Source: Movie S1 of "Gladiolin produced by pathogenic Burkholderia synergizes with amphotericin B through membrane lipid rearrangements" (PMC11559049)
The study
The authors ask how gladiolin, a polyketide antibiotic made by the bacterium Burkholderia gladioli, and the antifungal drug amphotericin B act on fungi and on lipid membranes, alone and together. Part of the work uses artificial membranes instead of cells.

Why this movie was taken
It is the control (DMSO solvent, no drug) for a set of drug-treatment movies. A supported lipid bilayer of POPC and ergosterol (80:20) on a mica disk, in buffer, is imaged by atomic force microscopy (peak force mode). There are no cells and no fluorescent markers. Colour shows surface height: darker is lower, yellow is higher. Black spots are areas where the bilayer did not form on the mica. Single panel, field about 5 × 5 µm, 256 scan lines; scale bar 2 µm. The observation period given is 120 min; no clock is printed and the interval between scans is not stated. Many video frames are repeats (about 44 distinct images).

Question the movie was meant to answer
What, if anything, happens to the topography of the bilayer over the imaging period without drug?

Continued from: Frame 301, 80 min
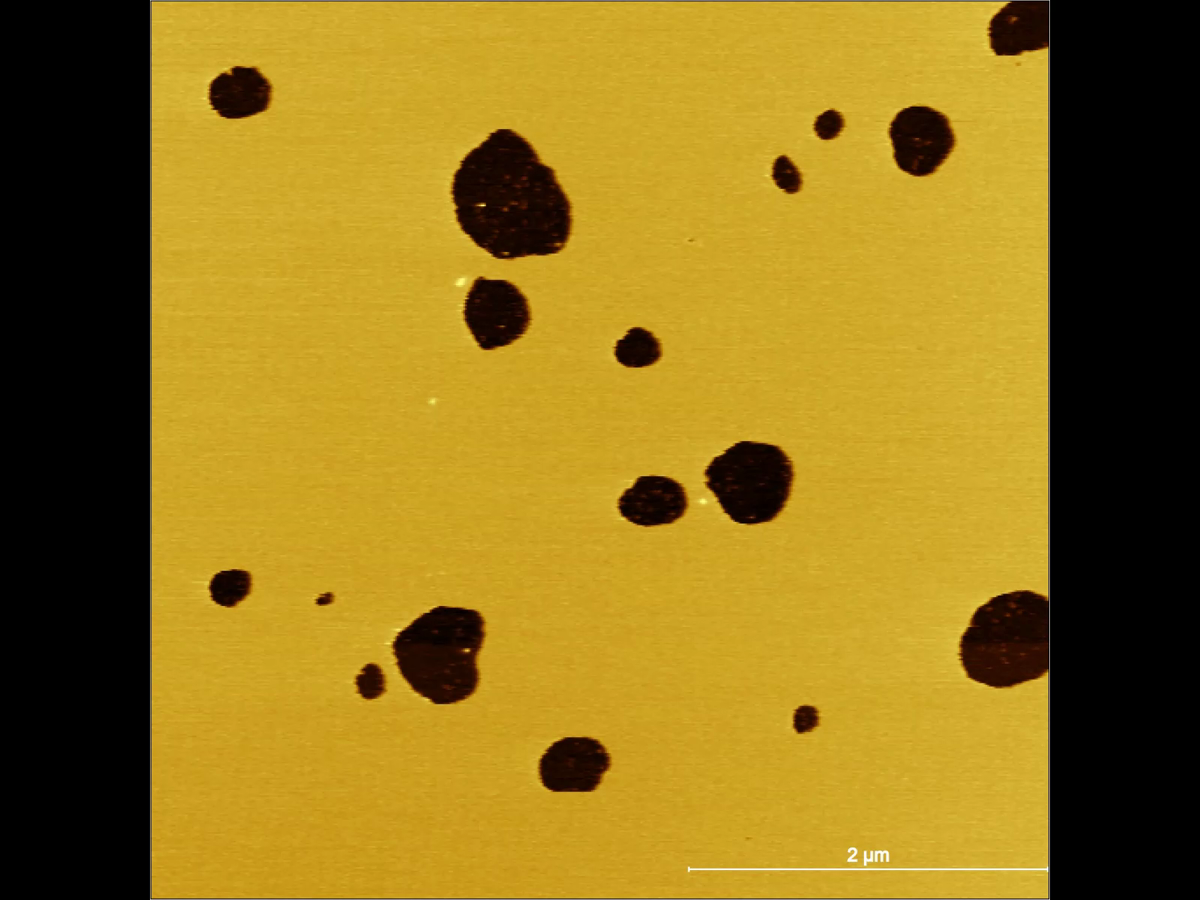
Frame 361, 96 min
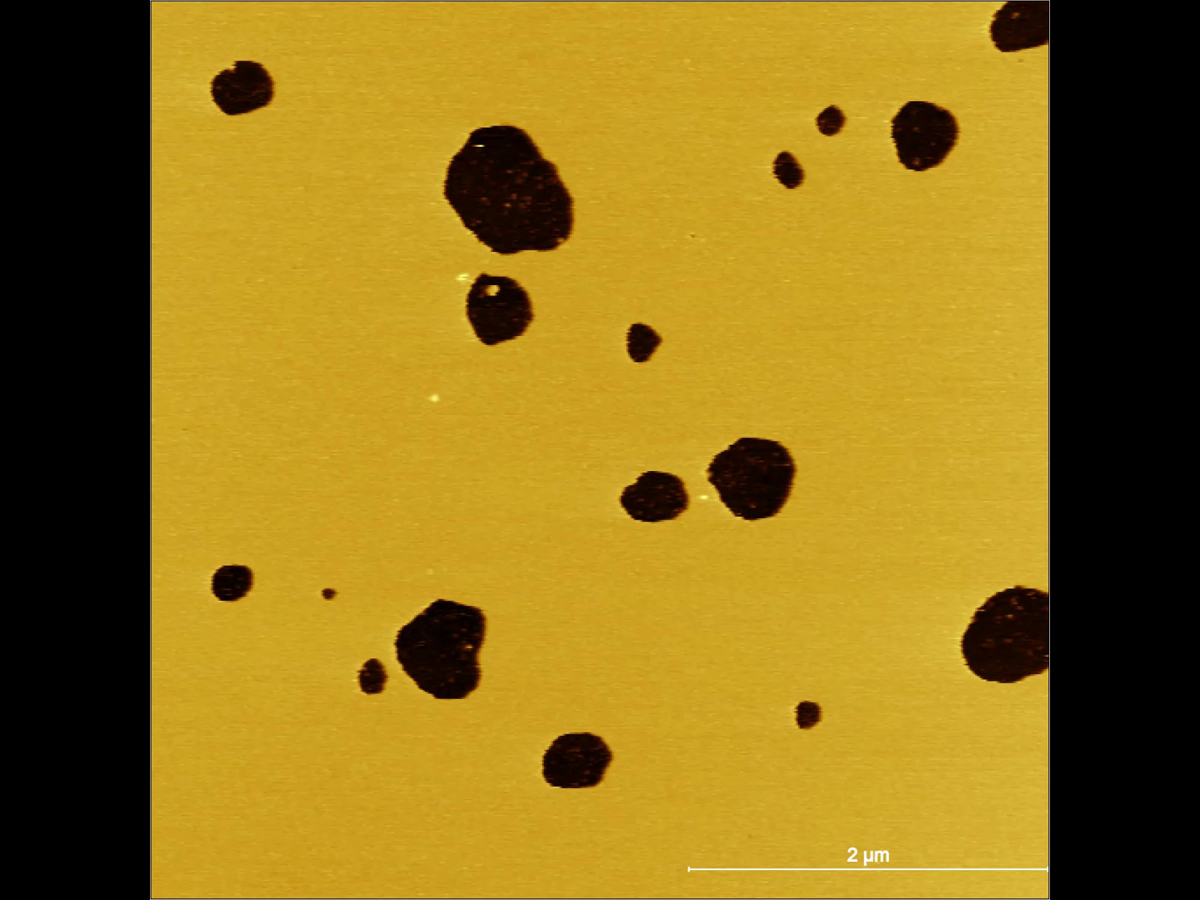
The membrane continues to close its central gap while retreating from the edge of the lobed one. The central gap narrows from about 0.25 to 0.19 µm, losing nearly 30% of its area. Its left rim advances first, while the right side hardly moves; later the gap becomes a blunt triangle pointing right. Line tension alone should round it, so the right rim is probably pinned, or tip contact is helping to move lipid.

At the lobed gap, the sheet first withdraws on the left, then the narrow top broadens in the last scan. This opens more than twice the area that the central gap loses, while the summed area of the whole gaps in the field changes by only about 1%. That strengthens the case for lipid redistribution rather than net healing.

A raised particle, roughly 70 to 80 nm wide, appears only in the last scan, inside the gap below, probably an adsorbed vesicle or lipid aggregate. The upper-left gap keeps its top notch. The sheet shows no clear new holes or thinning.

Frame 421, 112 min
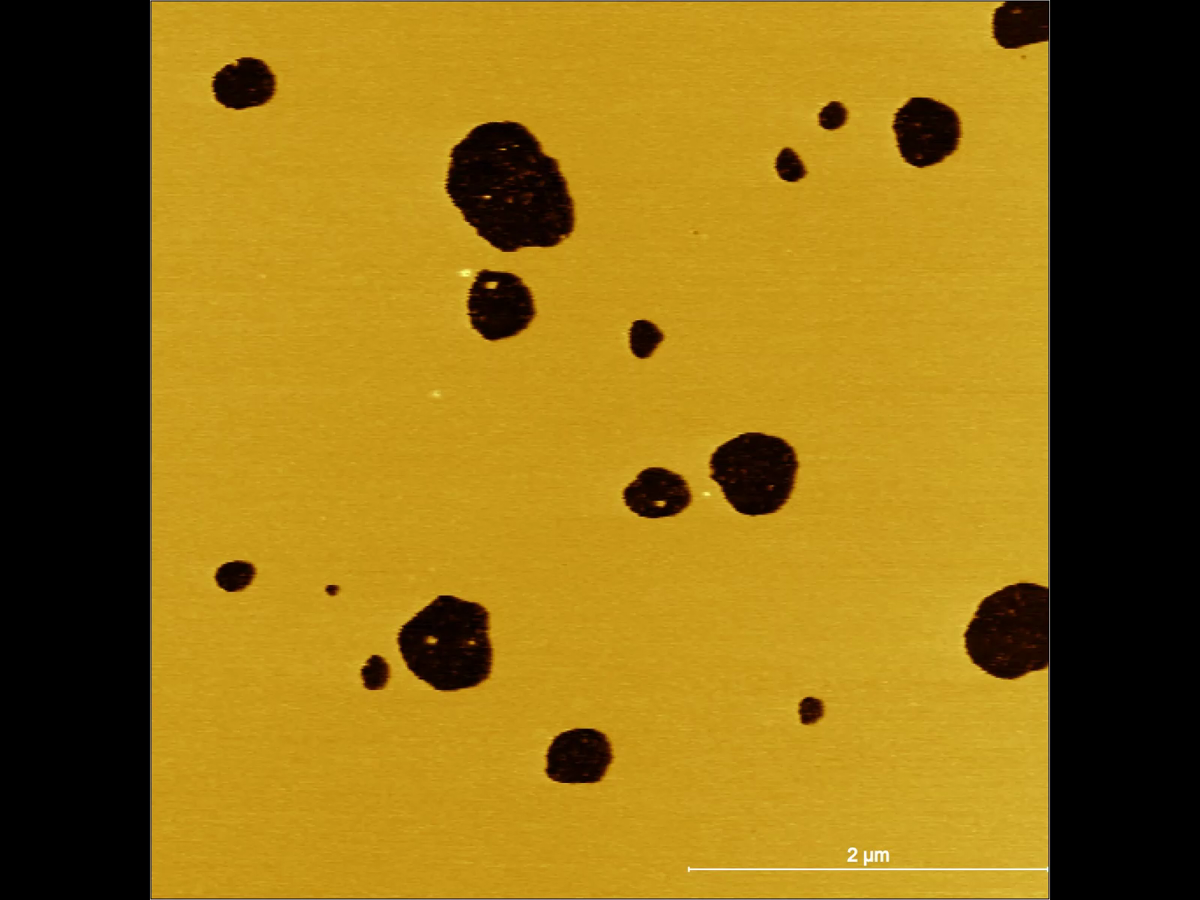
The membrane's main event is the release of what remained of the kidney-shaped gap's notch. Between the 96 and 100 min scans, early in this interval, the rim there pulls back by roughly 60 nm, and afterwards it barely moves. The notch was already shallow, about 30 nm deep, so this last step straightens the right margin and enlarges the gap by about 5%, as expected when a pinned edge comes free and line tension shortens it. The nearby speck stays on the gap floor while the rim retreats, so the speck either lost its grip or was never the pin, which weakens my earlier reading of it.

Elsewhere, the small left-hand gap flattens from about 0.20 to 0.17 µm high, while the central gap stalls near 0.19 µm.

The particle beneath the lobed gap persists, and new ones appear inside the gap beside the triangular one at 108 min and inside the former kidney at 112 min. They are probably vesicles or lipid aggregates adsorbing to exposed mica. The continuous sheet shows no thinning or clear new holes, so nothing indicates solvent damage.

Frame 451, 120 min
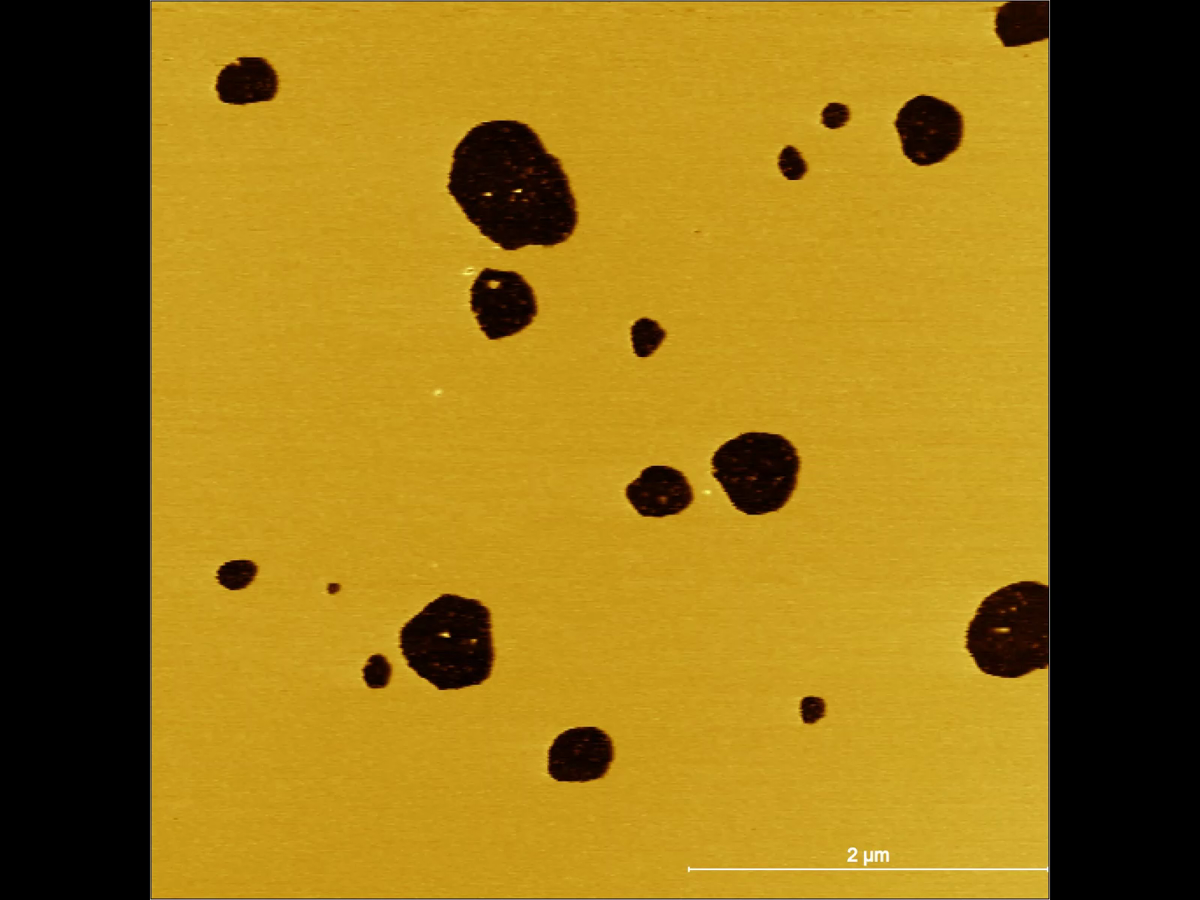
The membrane ends its time in DMSO nearly stable: its rims hardly move, and the main change is loosely held material coming and going. The gap beneath the lobed one keeps the bluntly pointed base it had at 108 min; its lower-left flank looked about 20 nm wider at 112 min and is back, which is only one scan pixel and need not mean lipid was added. A raised patch appears inside that base in the 116 min scan and is gone in the last one, while the particle near the top stays. It is probably a vesicle or lipid fragment that the tip dislodged or that left by itself.

The particle inside the gap beside the triangular one is reduced to a faint low spot by the last scan, so this adsorption is reversible or tip-sensitive. The small notch in that gap's upper-left rim was there before the particle came, so it is not a mark of its departure. The central gap stays near 0.19 µm.

Overall, the bilayer smoothed its edges and shifted lipid between gaps, without visible thinning, domains or clear new holes. Drug effects must be judged against this slow baseline remodelling.

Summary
A POPC–ergosterol bilayer on mica is a fluid sheet whose gaps expose energetically costly edges. Line tension probably drives edge shortening, opposed by adhesion, pinning and limited lipid supply. At 0 min the sheet is continuous apart from about eighteen gaps. The central gap shrinks from about 0.23 µm² at 0 min to 0.20 by 8 min, 0.15 by 16 min and 0.08 by 48 min. It reaches 0.03 µm² by 96 min, then stalls, having lost over four-fifths of its area.

Early on, most gaps hold or shrink, and the summed area of the gaps lying wholly in the field falls by about a fifth by 48 min, so lipid probably enters from outside the field or from adsorbed material. From then to 120 min that sum stays level within about 2%, while the edges shorten slightly further: closure of small gaps is now balanced by retreat elsewhere. The triangular and kidney-shaped gaps widen between 56 and 64 min, during poor tip tracking, the lobed gap becomes a larger oval by 96 min, and the kidney loses the rest of its notch by 100 min. Particles come and go inside gaps, once at 44 min and more often from 96 min. The continuous sheet stays uniform to 120 min.

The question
Without drug, the bilayer's continuous surface is stable, while its pre-existing gaps slowly remodel. Comparing 16, 48, 96 and 120 min shows no visible thinning, height domains or clear new holes, but small gaps shrink, outlines smooth and a few large gaps widen. By contrast, the companion amphotericin B movie develops new shallow depressions and raised patches in the sheet, so this kind of imaging can show such changes. The movie answers the topography question clearly at this resolution, but only partly shows what solvent does. Central gap shrinkage begins before the DMSO card, yet less than a fifth of it falls in those baseline scans (0 to 8 min), and no solvent-free bilayer is followed for the full period. Pits smaller than about 20 nm and small height changes would be missed. Times from frame number are approximate, and tip effects are not excluded.

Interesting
First, small gaps close while the lobed gap enlarges, with little change in total gap area, a ripening-like pattern that could mean lipid moves between rims. The changes are clear (compare 48 and 120 min); the transfer is a guess. Total gap area could be measured over a larger field, and continuous scanning compared with scans only at the start and end to test tip-driven spreading.

Second, edges move in steps: the central gap rounds abruptly near 48 min, and the rim at the kidney's notch stays fixed until 96 min, then pulls back about 60 nm by 100 min. This suggests intermittent pinning, with moderate confidence, although its speck may not be the pin. Faster scans, or changing salt, calcium or substrate, could test adhesion.

Third, two tiny pits, present from 0 min, become raised specks at the same sites at about 56 and 60 min, during poor tip tracking, and stay raised. Vesicles or debris, perhaps dropped by the tip, may plug defects. The change is clear, but the identity is unknown. Force mapping could test softness, and labelled lipid with fluorescence could test composition.

